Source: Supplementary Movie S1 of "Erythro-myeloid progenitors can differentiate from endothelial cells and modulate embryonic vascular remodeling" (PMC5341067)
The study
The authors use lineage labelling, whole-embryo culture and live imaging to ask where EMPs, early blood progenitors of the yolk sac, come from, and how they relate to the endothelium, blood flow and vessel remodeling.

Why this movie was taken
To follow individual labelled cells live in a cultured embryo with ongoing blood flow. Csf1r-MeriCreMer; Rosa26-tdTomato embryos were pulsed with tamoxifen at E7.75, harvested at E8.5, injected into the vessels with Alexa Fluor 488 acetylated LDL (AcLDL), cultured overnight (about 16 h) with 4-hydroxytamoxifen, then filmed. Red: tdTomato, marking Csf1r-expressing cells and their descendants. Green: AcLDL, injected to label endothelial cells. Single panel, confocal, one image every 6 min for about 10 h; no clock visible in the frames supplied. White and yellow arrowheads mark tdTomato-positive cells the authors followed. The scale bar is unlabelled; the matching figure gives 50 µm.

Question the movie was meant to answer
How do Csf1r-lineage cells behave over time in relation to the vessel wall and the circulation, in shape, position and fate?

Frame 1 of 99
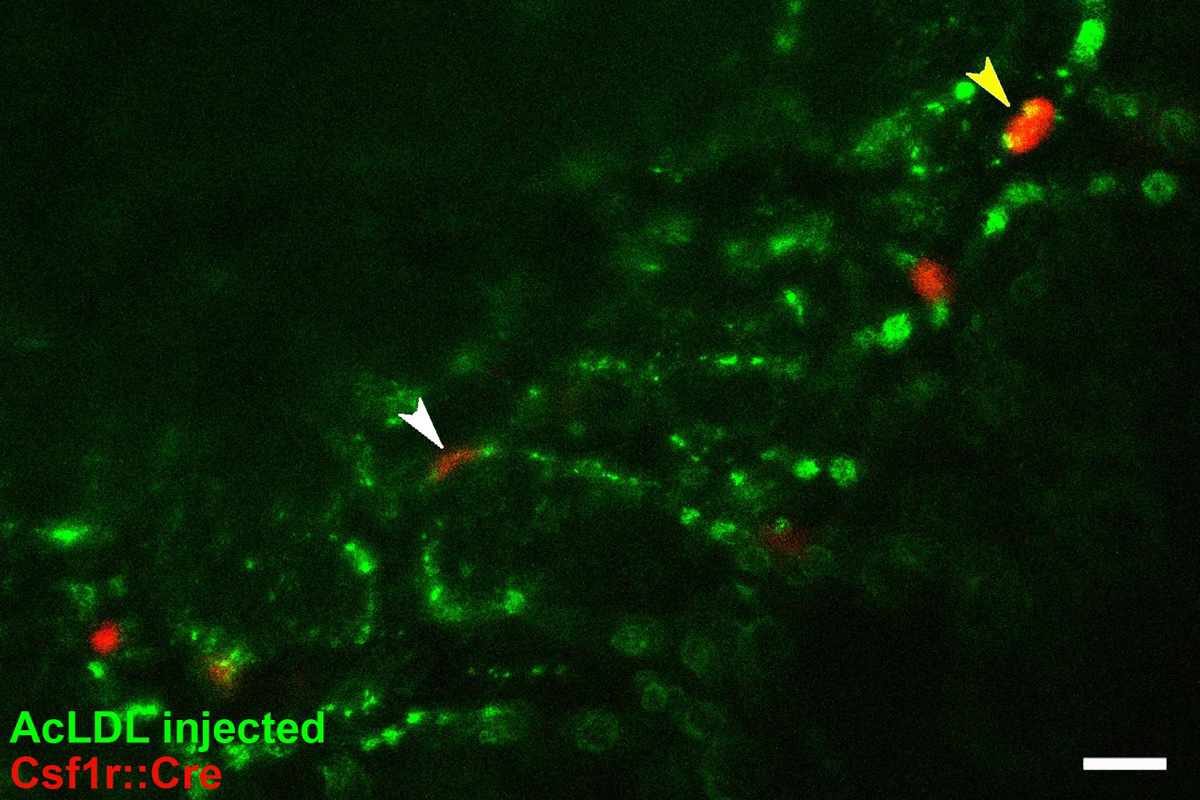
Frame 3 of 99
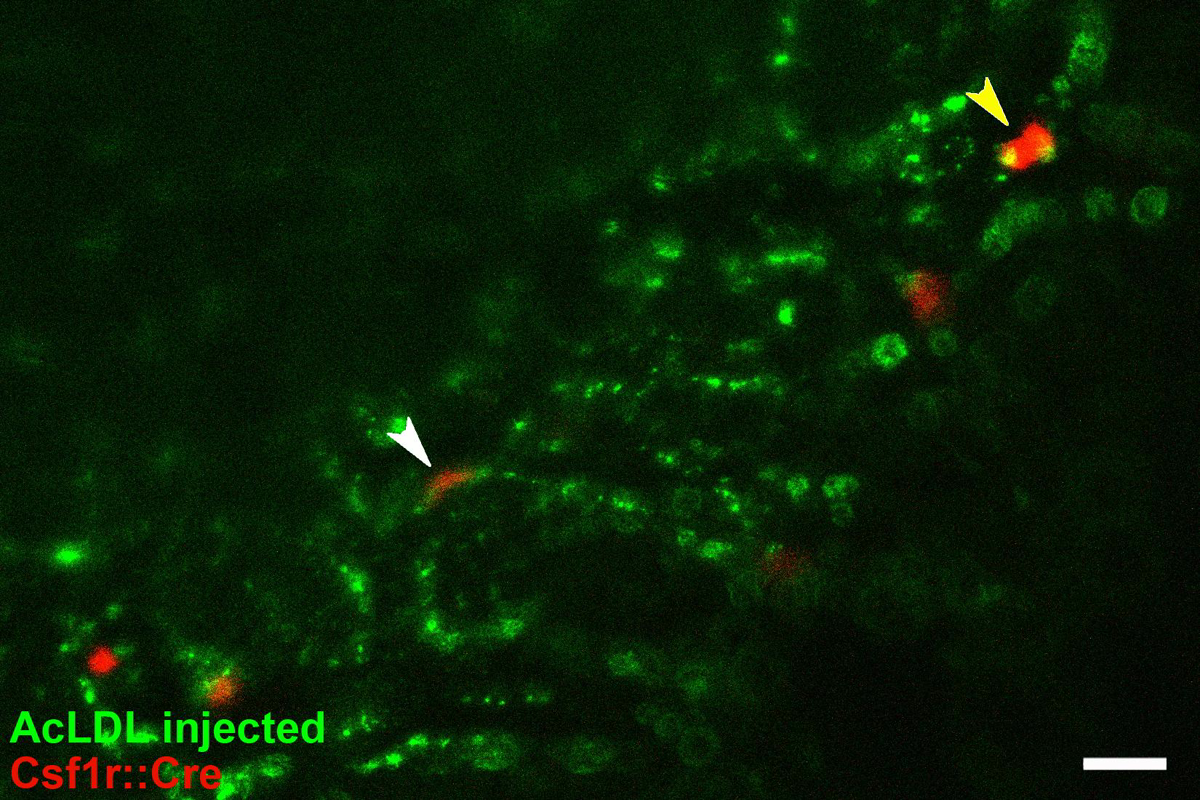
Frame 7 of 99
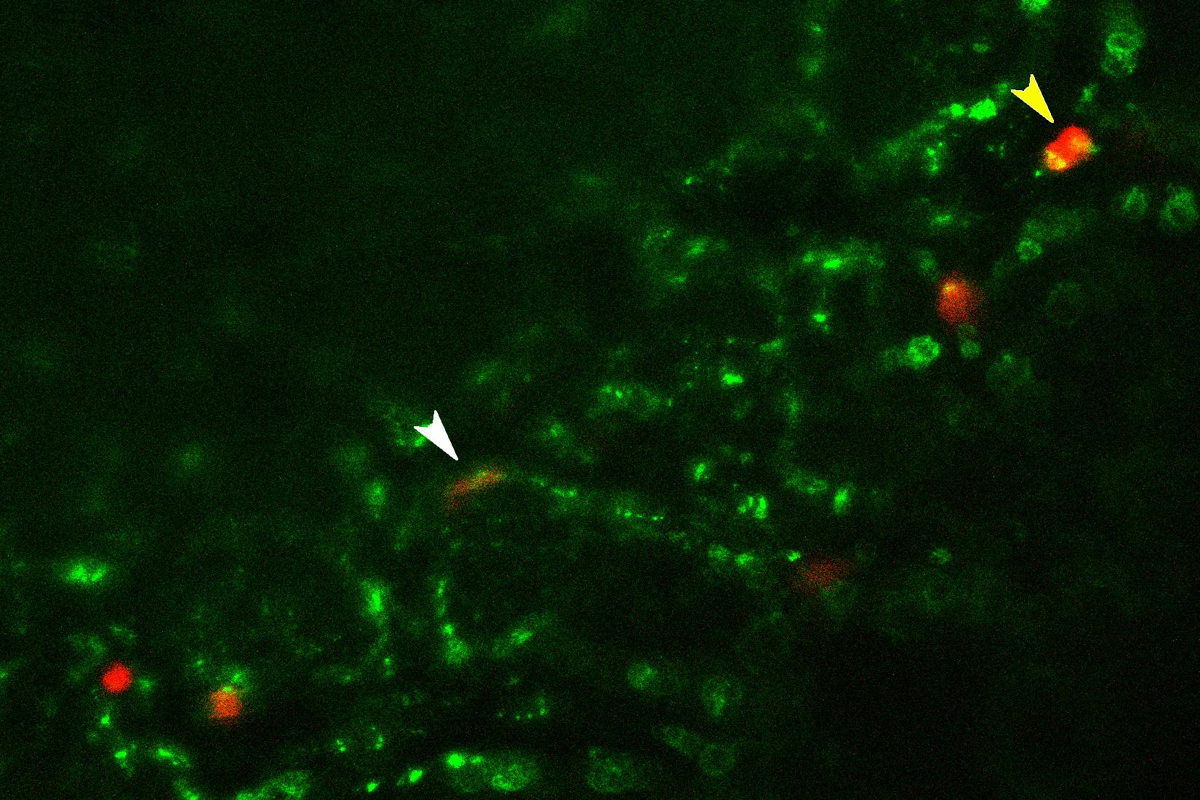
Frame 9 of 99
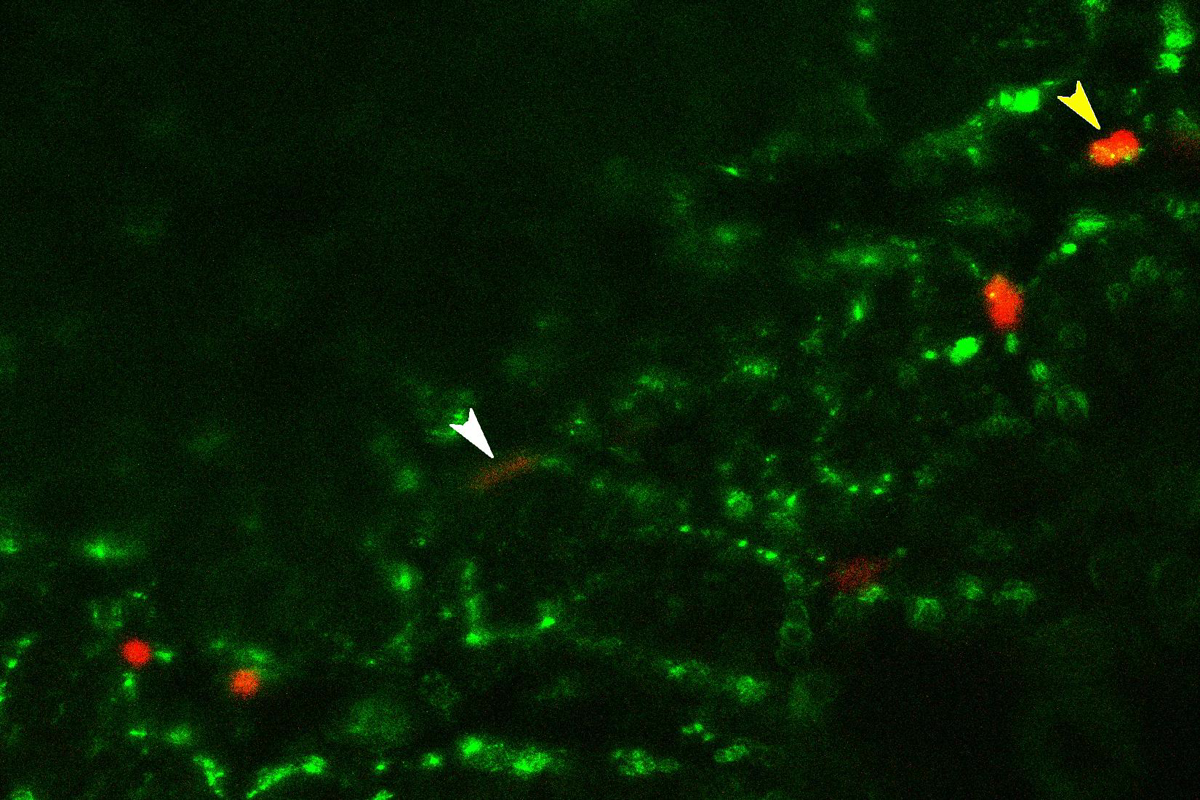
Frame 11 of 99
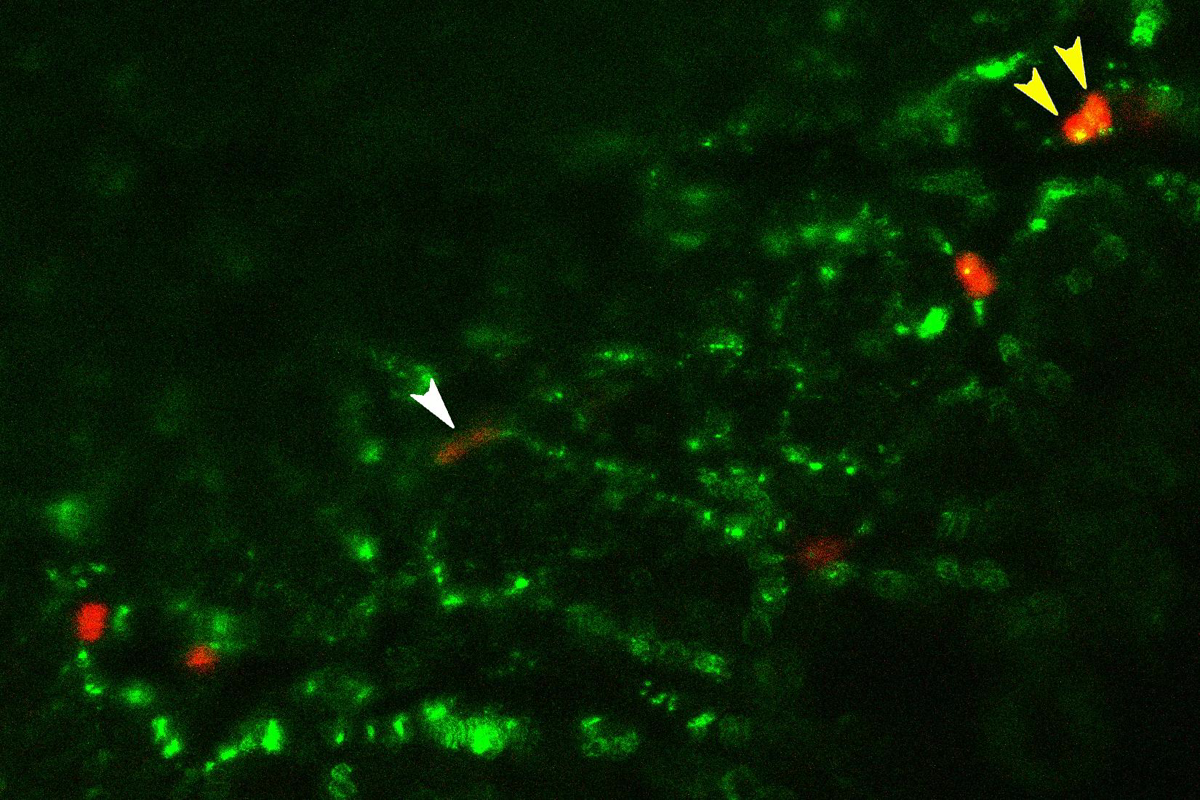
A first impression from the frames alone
Two cells may be at different stages of one sequence: round on the wall, divide there, part, then one daughter leaves. The yellow-arrowed cell begins compact, becomes two bodies (clear by 43), and the AcLDL-rich one is gone after 78 while its partner remains. The white-arrowed cell begins flat, rounds by about 43-45, stays beside the wall, and becomes a bar marked by two arrowheads at 99. Read together, the white-arrowed cell could be several hours behind. Division on the wall would then add cells before release, and one sister could be kept as a wall-bound source. This ordering is inferred from two cells and neither shows nuclei dividing.

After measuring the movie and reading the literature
Blood progenitors divide on vessel wall, one leaves
In one cultured mouse yolk sac, one pair of labelled blood-progenitor cells separates beside the vessel wall and one of the two abruptly vanishes while another cell goes from flat to round, which the authors already report as budding, division and release, but no division is clearly seen and only 1 of 5 disappearances in the three movies follows a visible separation.

The proposal is that two labelled cells show one programme: round up on the vessel wall, divide there, part, and let one daughter go while the other is kept. The decisive test, nuclei followed through many sister pairs, cannot be run here, and the count that can be made goes against a required division: of five labelled cells I saw disappear in three movies, one did so after a visible separation.

Parts of the account are seen. The white-arrowed cell starts flat (34 x 12 µm) and is round by about frame 45. The yellow-arrowed body becomes two separate bodies by frames 42-43. The left one has more AcLDL in 34 of 34 frames, highest in its core, so the label appears to belong to the cell. It vanishes between frames 78 and 80; frame 79 is a copy of 78. Its partner stays equally bright, so focus is not the cause. Entry into blood is likely but was not caught.

Division is weaker. The yellow body is already about twice a single cell's area in frame 1 and notched soon after, so its mitosis was not filmed; two apposed neighbours would look similar. The white cell's bar at frame 99 is a real elongation, beyond all 54 preceding round frames, which favours the authors. Yet its red profile and area stay within the undivided range, and Fig. 4 shows the same bar without a gap.

Other cells do not follow the order. One crawls 63-97 µm, depending on the reference, loses its AcLDL signal and is gone from frame 31 without a division seen. Another becomes bar-like, then spreads and branches. Movies S2 and S3 show departures with no division seen, but from older embryos, and the S2 cell's start is ambiguous. Retention rests on one pair watched two more hours, and the pair's AcLDL difference was already narrowing.

The source paper says nearly all of this: Fig. 4's title gives the sequence, its text says one daughter enters circulation while the other remains, and the Discussion raises asymmetric division and admits the second cell's fate is unknown. Figs 3, 5 and 6 add AcLDL, flow and crawling data but no division counts. A quail study, which I opened, reports rounding, apparent mitosis and rare loss of one of a pair to flow.

What is left as new is small: the lost body is the AcLDL-richer one, in one pair, and most departures seen had no visible division. The stage ordering remains a hypothesis already in print and untested here.

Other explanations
1. Two neighbours already apposed at the start, not sisters (about 30%). For: twice single-cell area in frame 1, notched by frame 5, hours before the gap at 42-43; labelled cells approach one another in S1 lower-left and S3. Against: equal size, no arrival seen.
2. Release does not require division (about 70% for these movies). For: 4 of 5 disappearances. Against: those cells may have divided before filming; some may be focus losses.
3. The lost body moved out of plane, extravasated or died (about 20%). For: lobed at frame 78, single plane. Against: round one frame earlier, no debris, partner unchanged.
4. Frame 99 is one cell turning or re-flattening (about 50%). For: one frame, dip 0.07, area unchanged, length equal to its early flat form. Against: aspect 2.01 exceeds 54 of 54 earlier round frames; the authors call it division. Fig. 4 at 10.1 h shows the same bar with no gap.
5. Which body stays is chance timing (about 65%). For: one pair, 2 h. Against: AcLDL differs in 34 of 34 frames, though frames of one pair are not independent cells.

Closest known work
Nearest: PMC5341067 (opened, source): same cells, same sequence, same asymmetric-division suggestion. New beyond it: only that the lost body is AcLDL-richer (1 pair) and that 4 of 5 disappearances lack a visible separation.
PMC3667859 (opened at passages): quail endothelial cells round, appear to divide, and on rare occasions one of the pair enters circulation while the other stays; proposes mitosis makes cells susceptible to flow. Same order and outcome; differs in species and in following endothelial cells rather than Csf1r-lineage progenitors.
PMC6172468 (abstract opening only, not opened): Kit ligand loss reduces yolk sac EMPs through a proliferation defect after emergence; no sister tracking in the part seen.

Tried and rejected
Red dip as a division marker: finds the separated yellow pair (0.56-0.59), not a split at frame 99 (0.07); early dim frames, and 13-14 and 18, gave false dips. My earlier suspicion that wall puncta overlie the left yellow body is weakened: green is highest in its core; overlap in depth cannot be excluded. My earlier crawl figure of about 100 µm depends on the reference: 97 or about 63 µm. Area halving to date the yellow mitosis: not discriminating. Focus loss for the yellow disappearance: rejected. One automatic reading at frame 80 hit the arrowhead tip (223) and was replaced by frames 82-83. Sharpness falls at frame 44 (Laplacian variance 3.0 to 1.9), so fine shape across it is not comparable. Six literature searches found no closer tracked-sister study.

